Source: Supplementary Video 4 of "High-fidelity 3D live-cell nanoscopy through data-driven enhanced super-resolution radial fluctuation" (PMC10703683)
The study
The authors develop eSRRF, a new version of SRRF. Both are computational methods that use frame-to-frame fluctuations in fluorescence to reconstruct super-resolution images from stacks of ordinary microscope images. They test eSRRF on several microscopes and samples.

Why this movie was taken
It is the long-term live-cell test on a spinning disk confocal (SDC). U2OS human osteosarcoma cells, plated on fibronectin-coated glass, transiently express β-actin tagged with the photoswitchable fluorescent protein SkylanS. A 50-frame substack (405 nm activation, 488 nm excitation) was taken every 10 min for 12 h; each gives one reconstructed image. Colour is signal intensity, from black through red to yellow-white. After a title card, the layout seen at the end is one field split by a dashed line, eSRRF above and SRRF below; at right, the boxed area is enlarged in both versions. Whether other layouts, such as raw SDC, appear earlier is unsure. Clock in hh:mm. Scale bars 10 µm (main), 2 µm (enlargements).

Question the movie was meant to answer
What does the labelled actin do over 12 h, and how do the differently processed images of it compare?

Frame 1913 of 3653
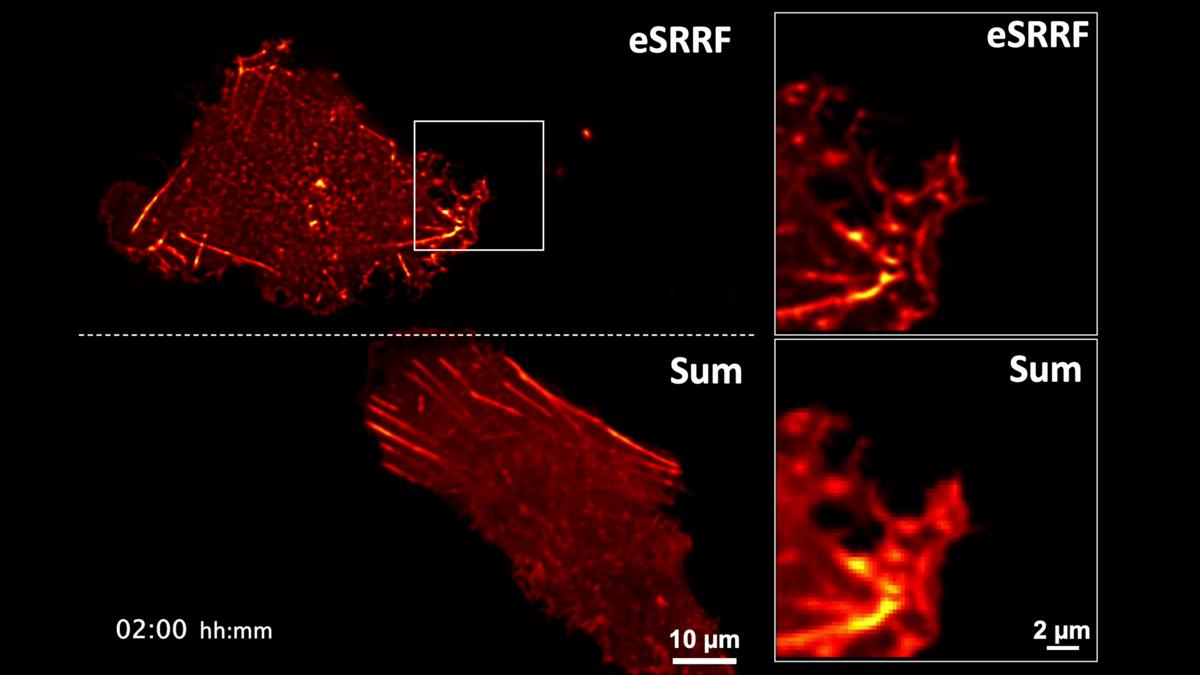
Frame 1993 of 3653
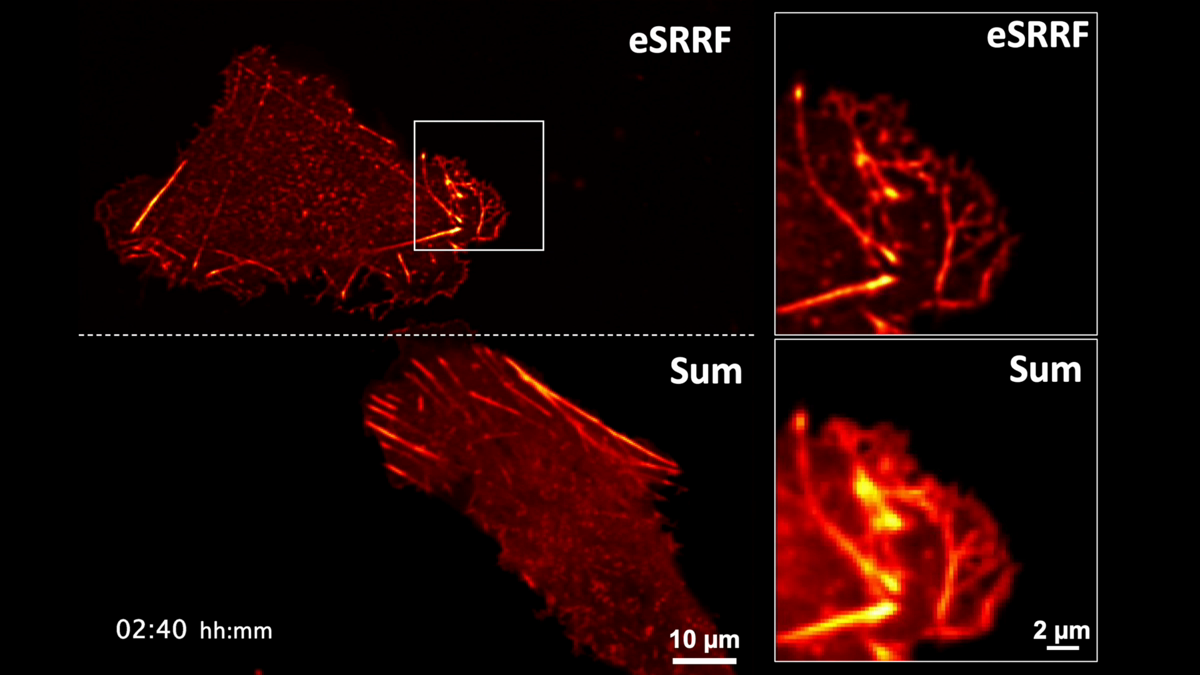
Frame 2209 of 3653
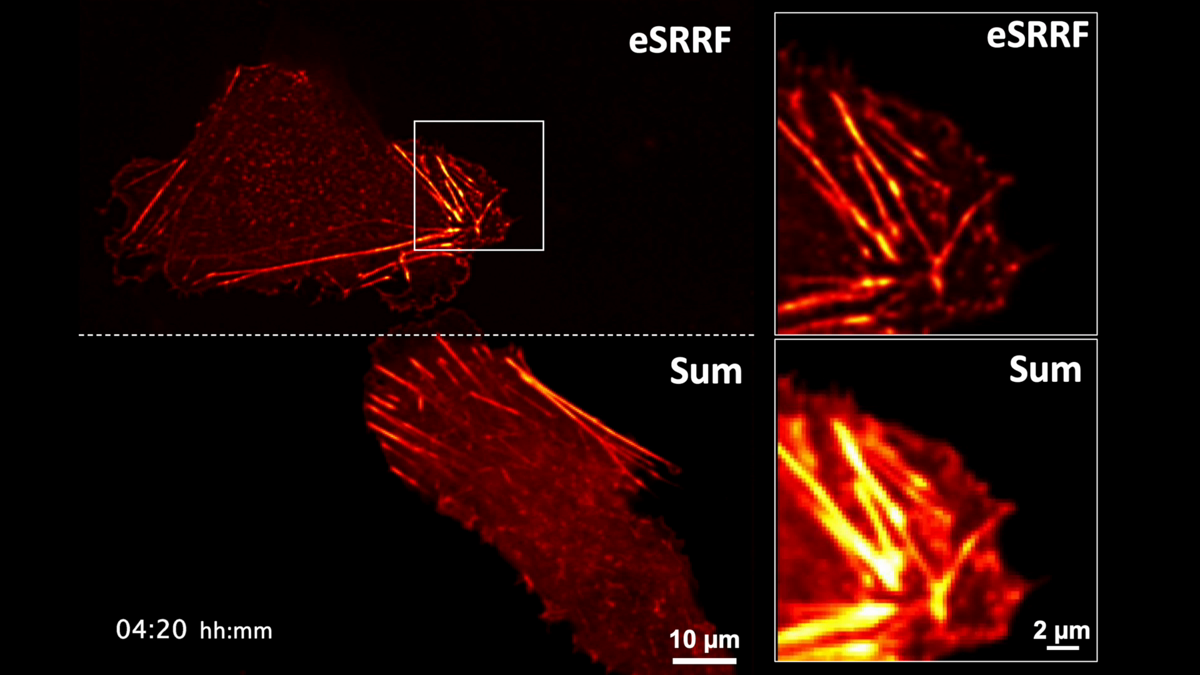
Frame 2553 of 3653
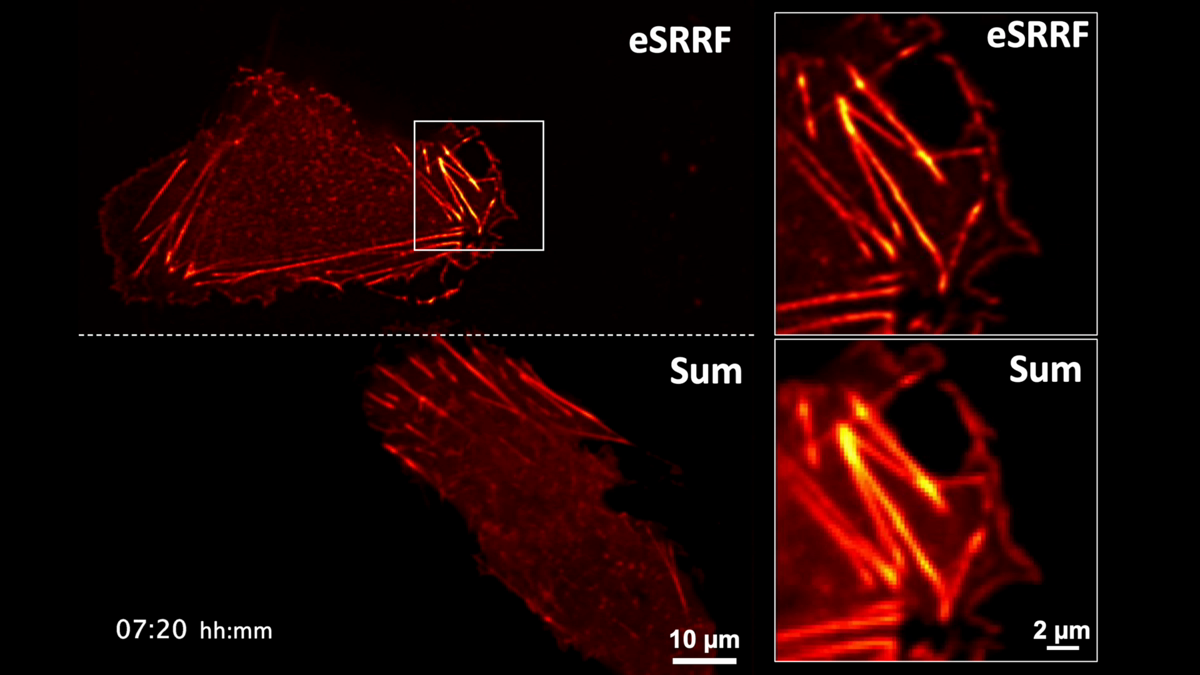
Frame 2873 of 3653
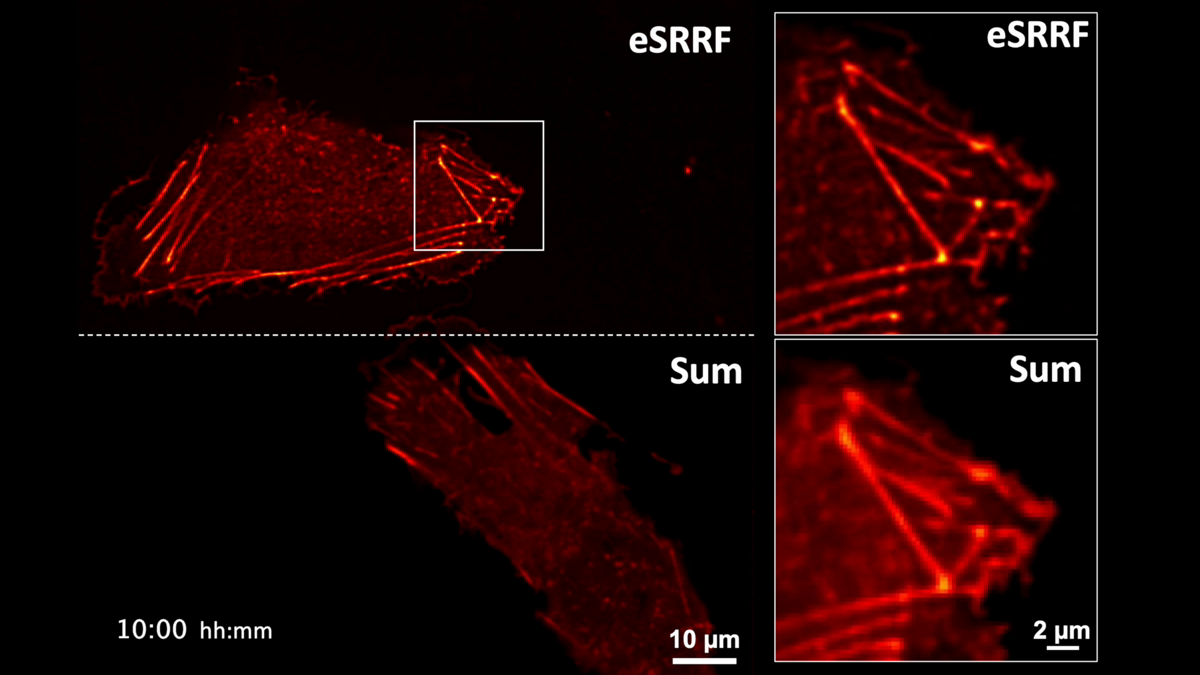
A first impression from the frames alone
The same lamella site opens and refills repeatedly, with a straight inner border along a stress fibre and a thin outer actin rim. Seen: a gap about 5 µm across is present at 05:10, 06:00, 06:50 and 07:20 in both eSRRF and sum. The notes record refilling between these times. Its inner side runs straight along a bundle and a narrow actin rim often survives outside it. The bundles hardly move, and other lobes hollow at different times. Established: Arp2/3-driven protrusion can close transcellular holes in endothelium. Inference: this may be a repeating tear-and-heal or dewetting-like cycle in a sheet hung between anchored fibres, with the fibre limiting how far it opens. Recurrence at one site in a cancer-derived cell is not explained by the background. Local lifting of the sheet out of the confocal section remains possible.

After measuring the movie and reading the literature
Cell edge repeatedly empties of actin and refills
In one of the two cells filmed, a patch of the thin margin about 5 µm wide lost its visible actin and regained it seven times in about three hours at the same spot beside a stress fibre, often between images only 10 minutes apart.

First, what cannot be tested: whether the gap is a hole through the cell. That needs a membrane label, depth and substrate contact, and the movie has one actin channel in one plane. The test for a flat border along the fibre was run and is borderline (p=0.059).

What is seen. In the upper of two U2OS cells, a patch of thin margin between the outermost stress fibre and the edge repeatedly loses all visible actin and regains it. Across the 10-min images, it is empty in eight images forming seven episodes from 04:40 to 07:20, and all seven refill. The count stays at seven in 17 of 20 threshold and patch settings. Gap area is about 15-36 µm2, with a displaced gap at 08:00 included. The alternation looks regular but is not beyond chance (p=0.13).

The cell outline has the same area in both states, so the rim mostly stays, although it is broken at 06:20. Six of eight holes face the fibre within 7°; two do not. My earlier, tighter figure was partly circular.

Artefacts explain little. Sum and eSRRF agree (rho 0.92); nearby lamella and fibre sharpness do not change with the gap; two other lobes of the same cell hollow without correlation. The second cell opens one gap, once, which shrinks and closes by 10:20 while a control area does not dim. That gap starts near the cell front, so it may be an inlet.

What is inferred. I favour real opening or collapse of the sheet followed by protrusive refilling (about 60%), because labelled soluble actin should otherwise remain visible. A sheet lifted out of focus is the main rival (about 25%). Tearing, dewetting, Arp2/3 closure and a limiting role of the fibre are untested. Light or actin overexpression as trigger is also untested; dose is given in the supplement.

The source paper does not report it in the text found by keyword or in Fig. 3e, which concerns bundles joining and parting beside this site. The nearest opened paper describes tunnel opening and closing cycles in toxin-treated endothelial cells. Left as new is repeated emptying and refilling at one site in one untreated, stress-fibred cancer cell. I score it a new case of a known kind, from one site in one cell.

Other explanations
1. Local lifting or ruffling of a continuous sheet out of the confocal section, rim attached (about 25%). For: one plane, actin only. Against: signal reaches background over 14-35 µm2 while rim and fibre stay sharp; the second cell's gap shrinks over successive images. Not excluded; the sharpness measure on thick fibres would miss a local lift.

2. Actin-poor but intact lamella (about 10%). For: only actin labelled. Against: soluble actin should remain visible; filled about 60-125, empty 3-19.

3. Focus drift, display scaling or reconstruction artefact (about 5%). Against: present in Sum and eSRRF, lobes uncorrelated, neighbours unchanged. Display brightness does vary (06:40), too little to empty a patch.

4. Light damage or actin overexpression as trigger: a cause compatible with the best reading, untested. 50 frames at 2 Hz, 405 nm 0.290 and 488 nm 0.766 W/cm2. Against plain toxicity: cells stay spread for 12 h and the series stops about 08:00 while imaging continues. No unlit control.

5. A true 20-min oscillator: not supported (p=0.13), and open to aliasing.

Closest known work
NEAREST: PMC10959525 (eLife 2024; opened, passages). Cycles of transcellular tunnel opening and closure in LifeAct-GFP endothelial cells treated with a RhoA-inhibiting toxin, preferentially at the thin periphery. Same: reversible micrometre openings in thin margin. Differs: endothelium, toxin, stress fibres disrupted.

PMC5490010 (Nat Commun 2017; opened, passages): tunnel width limited by an actomyosin cable, closure by Arp2/3 lamellipodia-like waves. Differs: a ring formed around the hole, not a pre-existing straight fibre.

PMC4320108 (PLoS One 2015; opened, passages): local lamellipodia close gaps between endothelial cells, not within one.

PMC3639391 (Martinelli 2013): could not be opened; known only; may be closer.

LEFT AS NEW: repeated emptying and refilling at one fibre-neighbouring site in one untreated, stress-fibred osteosarcoma cell.

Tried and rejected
Regular 20-min alternation: not beyond chance (p=0.13). Straight border along the fibre as a general rule: first test partly circular; the independent test gave 6 of 8 parallel and flatness p=0.059, so narrowed. Synchrony of lobes: none found. eSRRF-only artefact: rejected. Retraction of the outer edge: rejected, outline unchanged. Full-panel eSRRF area at the boxed lobe: contaminated by the drawn box, not used. Enclosed-hole area misses 06:20, so a patch was added. Fibre shift (≤0.06 µm per step) comes from an upscaled inset and is not relied on. Ten literature searches returned many off-topic papers, so absence from print is not established.

